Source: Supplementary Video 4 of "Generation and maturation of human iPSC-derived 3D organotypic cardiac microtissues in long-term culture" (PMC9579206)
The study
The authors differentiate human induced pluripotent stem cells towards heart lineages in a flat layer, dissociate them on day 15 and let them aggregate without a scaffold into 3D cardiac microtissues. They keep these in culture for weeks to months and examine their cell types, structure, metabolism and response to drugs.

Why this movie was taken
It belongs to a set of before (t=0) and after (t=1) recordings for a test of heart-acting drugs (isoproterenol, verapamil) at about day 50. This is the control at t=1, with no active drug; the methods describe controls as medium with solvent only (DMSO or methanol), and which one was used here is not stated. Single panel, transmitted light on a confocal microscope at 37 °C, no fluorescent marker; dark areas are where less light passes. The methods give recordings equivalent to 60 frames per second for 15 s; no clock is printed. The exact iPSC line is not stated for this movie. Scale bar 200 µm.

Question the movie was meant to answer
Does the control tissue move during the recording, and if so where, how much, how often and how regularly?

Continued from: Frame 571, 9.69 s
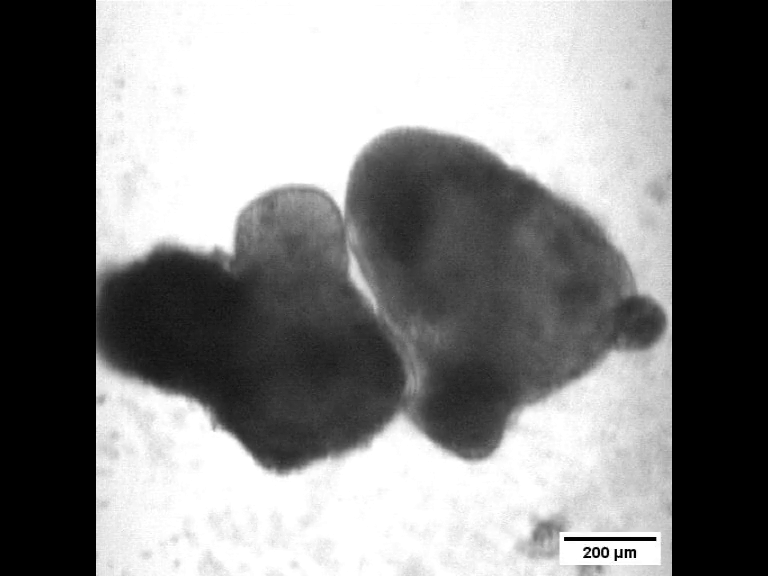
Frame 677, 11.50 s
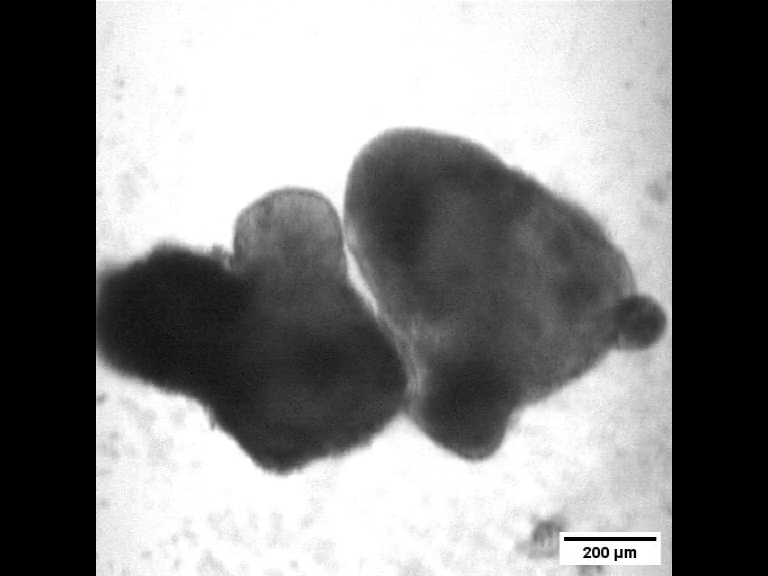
The microtissue rests fully after its fifth beat, then fires a sixth, and the rhythm slows again. The dome is restored by about 10.0 s and stays in diastole through 11.19 s. The next twitch begins at about 11.35 s, and by 11.50 s it is near full shortening: the dome's top is already about 7 µm down, while its lean, which peaked at 11.43 s, has started to recover. The sequence matches earlier beats, so much the same muscle is probably recruited.

The fifth-to-sixth onset interval is about 2.2 s, or 28 beats per minute, so the acceleration covered only two intervals. A lasting switch to a faster pacemaker, which I favoured at 9.69 s, now looks less likely. A passing change in diastolic depolarisation, brief competition between pacemaker sites or a short run of triggered beats fits better. The pause is not longer than the first ones, so the faster spell left no obvious pacemaker suppression. The resting position stays shifted by 2–3 µm while the rate slows, so that shift does not by itself set the rate.

Overall, the tissue averages about 29 beats per minute, irregularly spaced. The right body's upper cleft-facing edge again follows by about 4–5 µm as that body tilts, leaving coupling unresolved.

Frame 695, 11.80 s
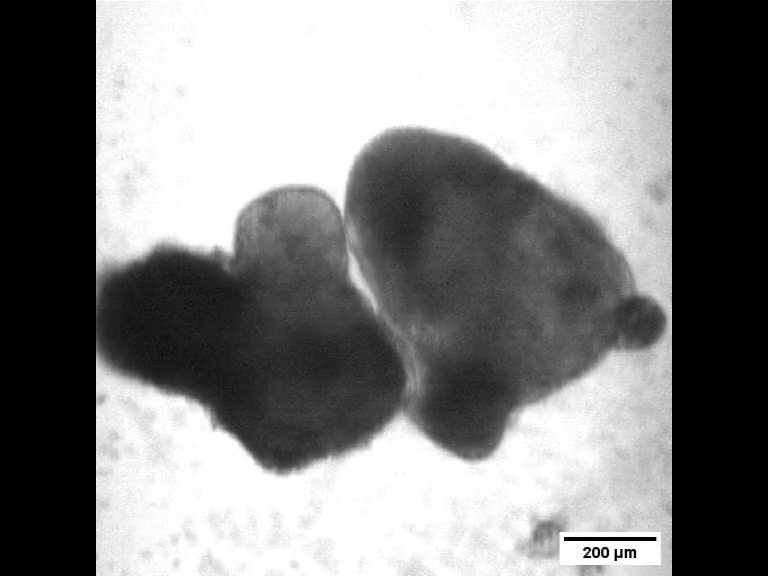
The microtissue passes the peak of its sixth twitch and relaxes. The dome's lean toward the dense body undoes first, with its cleft-side margin swinging back about 3 µm between 11.50 and 11.65 s. Its flattened top stays fully down, about 9 µm, until about 11.60 s, then rises roughly 7 µm by 11.80 s. Lean recovered before height in the earlier beats too, so this sequence is built into the tissue's contraction, probably either as muscle regions that act out of step or as the compliant dome's slower vertical recoil.

Recovery within roughly a quarter of a second matches earlier beats. Calcium reuptake and cross-bridge release therefore probably proceed much as before, whether the preceding pause was short or long. That again places the rhythm's irregularity in when beats start, rather than in how the muscle contracts and relaxes.

The right body tilts back as a unit: its upper cleft-facing edge returns by about 3–4 µm, its lower lobe by 2–3 µm the opposite way, and its bud holds still. Passive rocking explains this simply, though coupling is not excluded.

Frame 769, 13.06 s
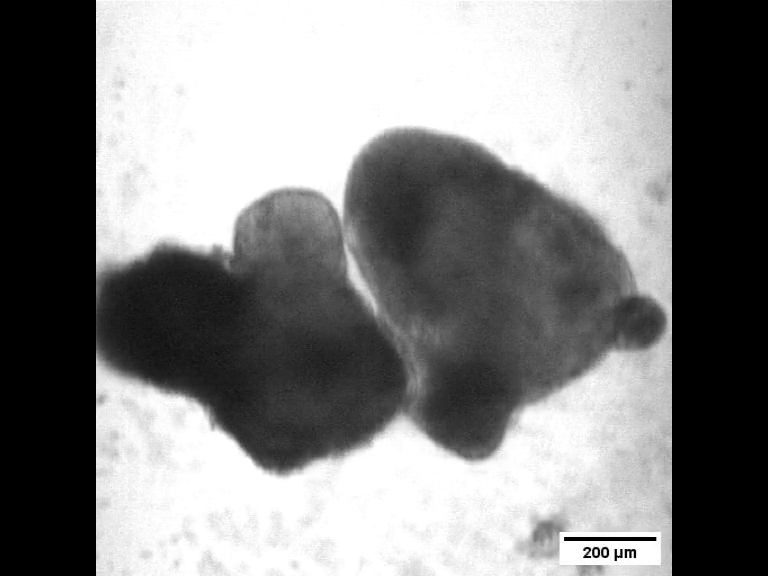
The microtissue completes its sixth relaxation, rests and then fires a seventh twitch, again early. The dome is restored by about 12.0 s and holds through 12.86 s. The twitch starts at about 12.9 s, and by 13.06 s the dome's top has dropped by about 7 µm and its cleft-side margin leans some 4 µm toward the dense body, while debris stays put. This familiar shape suggests that calcium-triggered force is again acting through much the same muscle.

The sixth-to-seventh onset interval is about 1.55 s, or 39 beats per minute, so the faster rhythm has returned after one longer pause. The last four intervals average about 1.7 s against 2.4 s for the first two, although the individual beats vary. Fluctuating diastolic depolarisation or alternating pacemaker sites now fits better than one brief triggered run. Full relaxation before each onset argues against calcium overload severe enough to leave residual tension, though it does not exclude spontaneous calcium release.

The right body's upper cleft-facing edge follows by about 4–5 µm and its lower lobe moves about 3 µm the other way, so it rocks as before and coupling remains unresolved.

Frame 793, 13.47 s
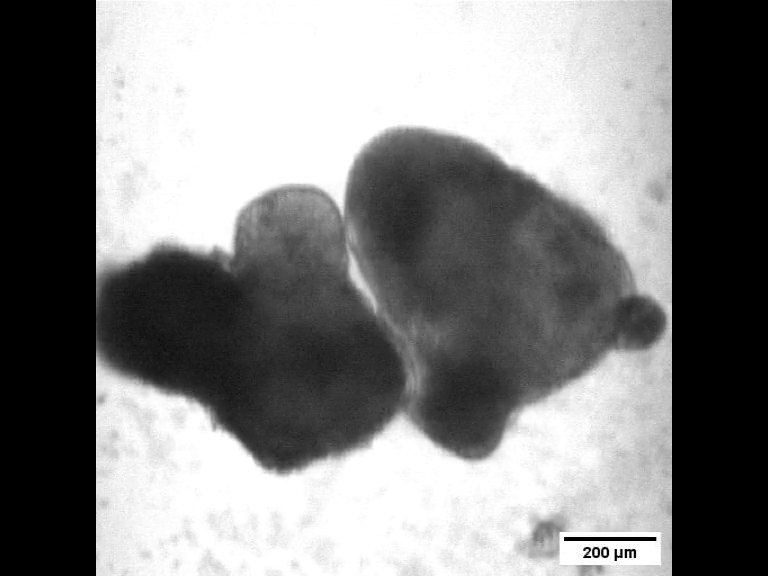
The microtissue passes the peak of its seventh twitch and relaxes. The dome's lean toward the dense body undoes first: its cleft-side margin swings back about 2–3 µm between 13.06 and 13.20 s, while the flattened top stays low. The top then rises roughly 5 µm between about 13.20 and 13.40 s, and by 13.47 s the dome is close to its resting shape. Earlier beats recovered in the same order, so how the tissue relaxes is reproducible even when beat timing is not. Calcium reuptake and cross-bridge detachment are probably little changed by the shorter preceding pause.

The peaks of the sixth and seventh beats lie about 1.55–1.6 s apart, or 38–39 beats per minute. This confirms an early seventh beat and leaves impulse initiation as the likely source of variability.

The right body's upper cleft-facing edge returns by about 3 µm and its lower lobe by 2–3 µm in the opposite direction while its bud stays still. It again rocks back nearly undeformed, which favours dragging without ruling out coupling.

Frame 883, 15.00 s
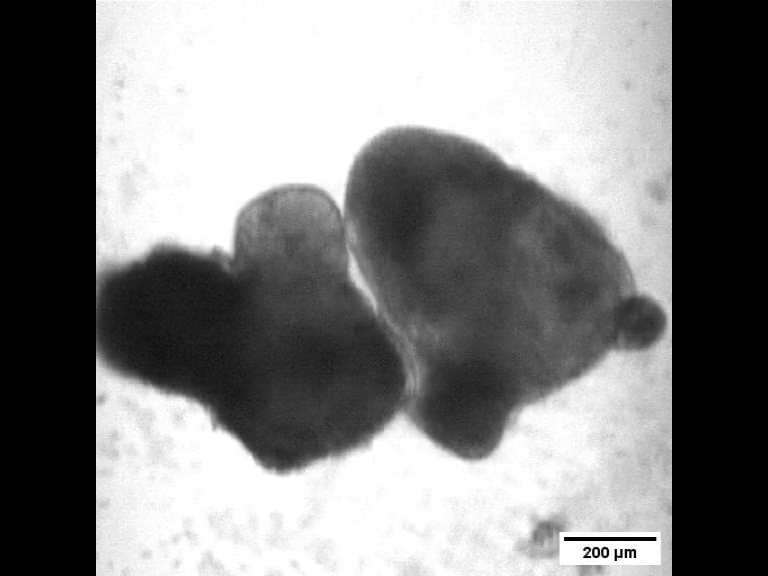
The microtissue finishes relaxing after its seventh beat and stays in diastole until the recording ends. From 13.72 to 15.00 s no part of either body twitches, so the next interval is already at least 2.1 s. Pacemaker-like cells have therefore probably slowed again, which supports fluctuating impulse initiation over a sustained acceleration. The slow creep of the resting position also eases, leaving the dome and the right body's upper edge within about 1–2 µm of where they started. Complete rest suggests that calcium clearance keeps pace.

Overall, this control makes seven visible twitches in 15 s, spaced about 1.5–2.5 s apart, or 31 beats per minute from first to last onset. Movement is largest at the dome, about 9 µm, with 4–5 µm at the dense body's lower margin. The right body rocks by about half a degree, its upper edge and lower lobe moving in opposite directions around a nearly still bud. Shape and recovery repeat well, but timing does not. Near-rigid rocking favours dragging of the right body, but electrical coupling is not excluded, and any solvent effect needs the t=0 recording.

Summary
This human cardiac microtissue beats spontaneously but slowly and unevenly. In such tissue, pacemaker-like cardiomyocytes depolarise, gap junctions spread the impulse, calcium entry and release shorten the sarcomeres, and calcium removal lets them relax. The movie shows only the mechanical end of that chain. The tissue rests until about 1.14 s, then twitches seven times, with onsets near 1.2, 3.5, 6.0, 7.7, 9.2, 11.35 and 12.9 s. In every beat the pale dome first leans toward the dense left body, then its top is pulled down about 9 µm, and it recovers within roughly 0.6 s. Intervals are 2.3 and 2.5 s at first, shorten to 1.7 and 1.5 s before the fourth and fifth beats, lengthen to 2.2 s before the sixth and shorten to 1.55 s before the seventh. Rest then lasts from about 13.7 s to the end. Twitch size and duration change little, so calcium clearance probably keeps pace and the variability probably lies in impulse initiation. The resting position creeps by about 2–4 µm after the third beat and partly returns by the end.

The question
Yes, the control tissue moves. Displacement is largest at the dome, about 9 µm, and reaches 4–5 µm at the dense body's lower margin. The right body tilts by about half a degree: its upper cleft-facing edge moves about 4–5 µm, its lower lobe about 2–3.5 µm the other way, and its bud barely moves. Seven twitches in 15 s average 31 per minute from first to last onset, with intervals of 1.5–2.5 s (mean 1.96 s, standard deviation 0.4 s, about 22%), so the rhythm is irregular. Frames at 1.22, 3.61, 6.09, 7.79, 9.37, 11.50 and 13.06 s show the beats; 0.68, 5.53 and 15.00 s show rest. The movie answers where, how much and how often clearly, and regularity only over six intervals. At t=0, what looks like the same tissue also makes seven beats, but more evenly (1.9–2.4 s, mean 2.3 s, standard deviation about 8%). One tissue cannot tell solvent from elapsed time, handling or chance.

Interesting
First, beat timing varies while twitch shape repeats, and more so here than at t=0. Fluctuating diastolic depolarisation, competing pacemaker sites or spontaneous calcium release could each do this. In other iPSC-derived aggregates, intervals vary widely without nerves and respond to small changes in temperature, oxygen and ions (PMC6403385). I am confident of the pattern, not the cause. Minutes-long voltage and calcium imaging, with funny-current block (ivabradine) or ryanodine-receptor inhibition, could help separate the causes.

Second, the dome's lean both starts and recovers before its change in height, in all seven beats. Muscle regions may act out of step, or the dome, perhaps thin-walled or fluid-filled, may follow and recoil slowly. I am confident of the order, not the cause. Calcium imaging with motion tracking, then sectioning with troponin and stromal markers, would test this.

Third, the right body rocks almost rigidly, deforming by only about 0.1%, while the dense body deforms several times more and turns the opposite way, so the two roll against each other at the cleft. This favours passive dragging. Weak contraction and electrical coupling remain possible, and pressed cardiac spheroids can also synchronise through mechanical coupling (PMC8313529). Optical mapping across the cleft, connexin-43 staining, or separating the bodies and watching each for beating would decide.

Fourth, the slow creep of the resting position starts about when the rhythm quickens. A later 2.2 s interval with the creep still near its maximum argues against a simple link. Resettling or changing background tension could cause it; longer recordings, with and without a myosin inhibitor, would tell.

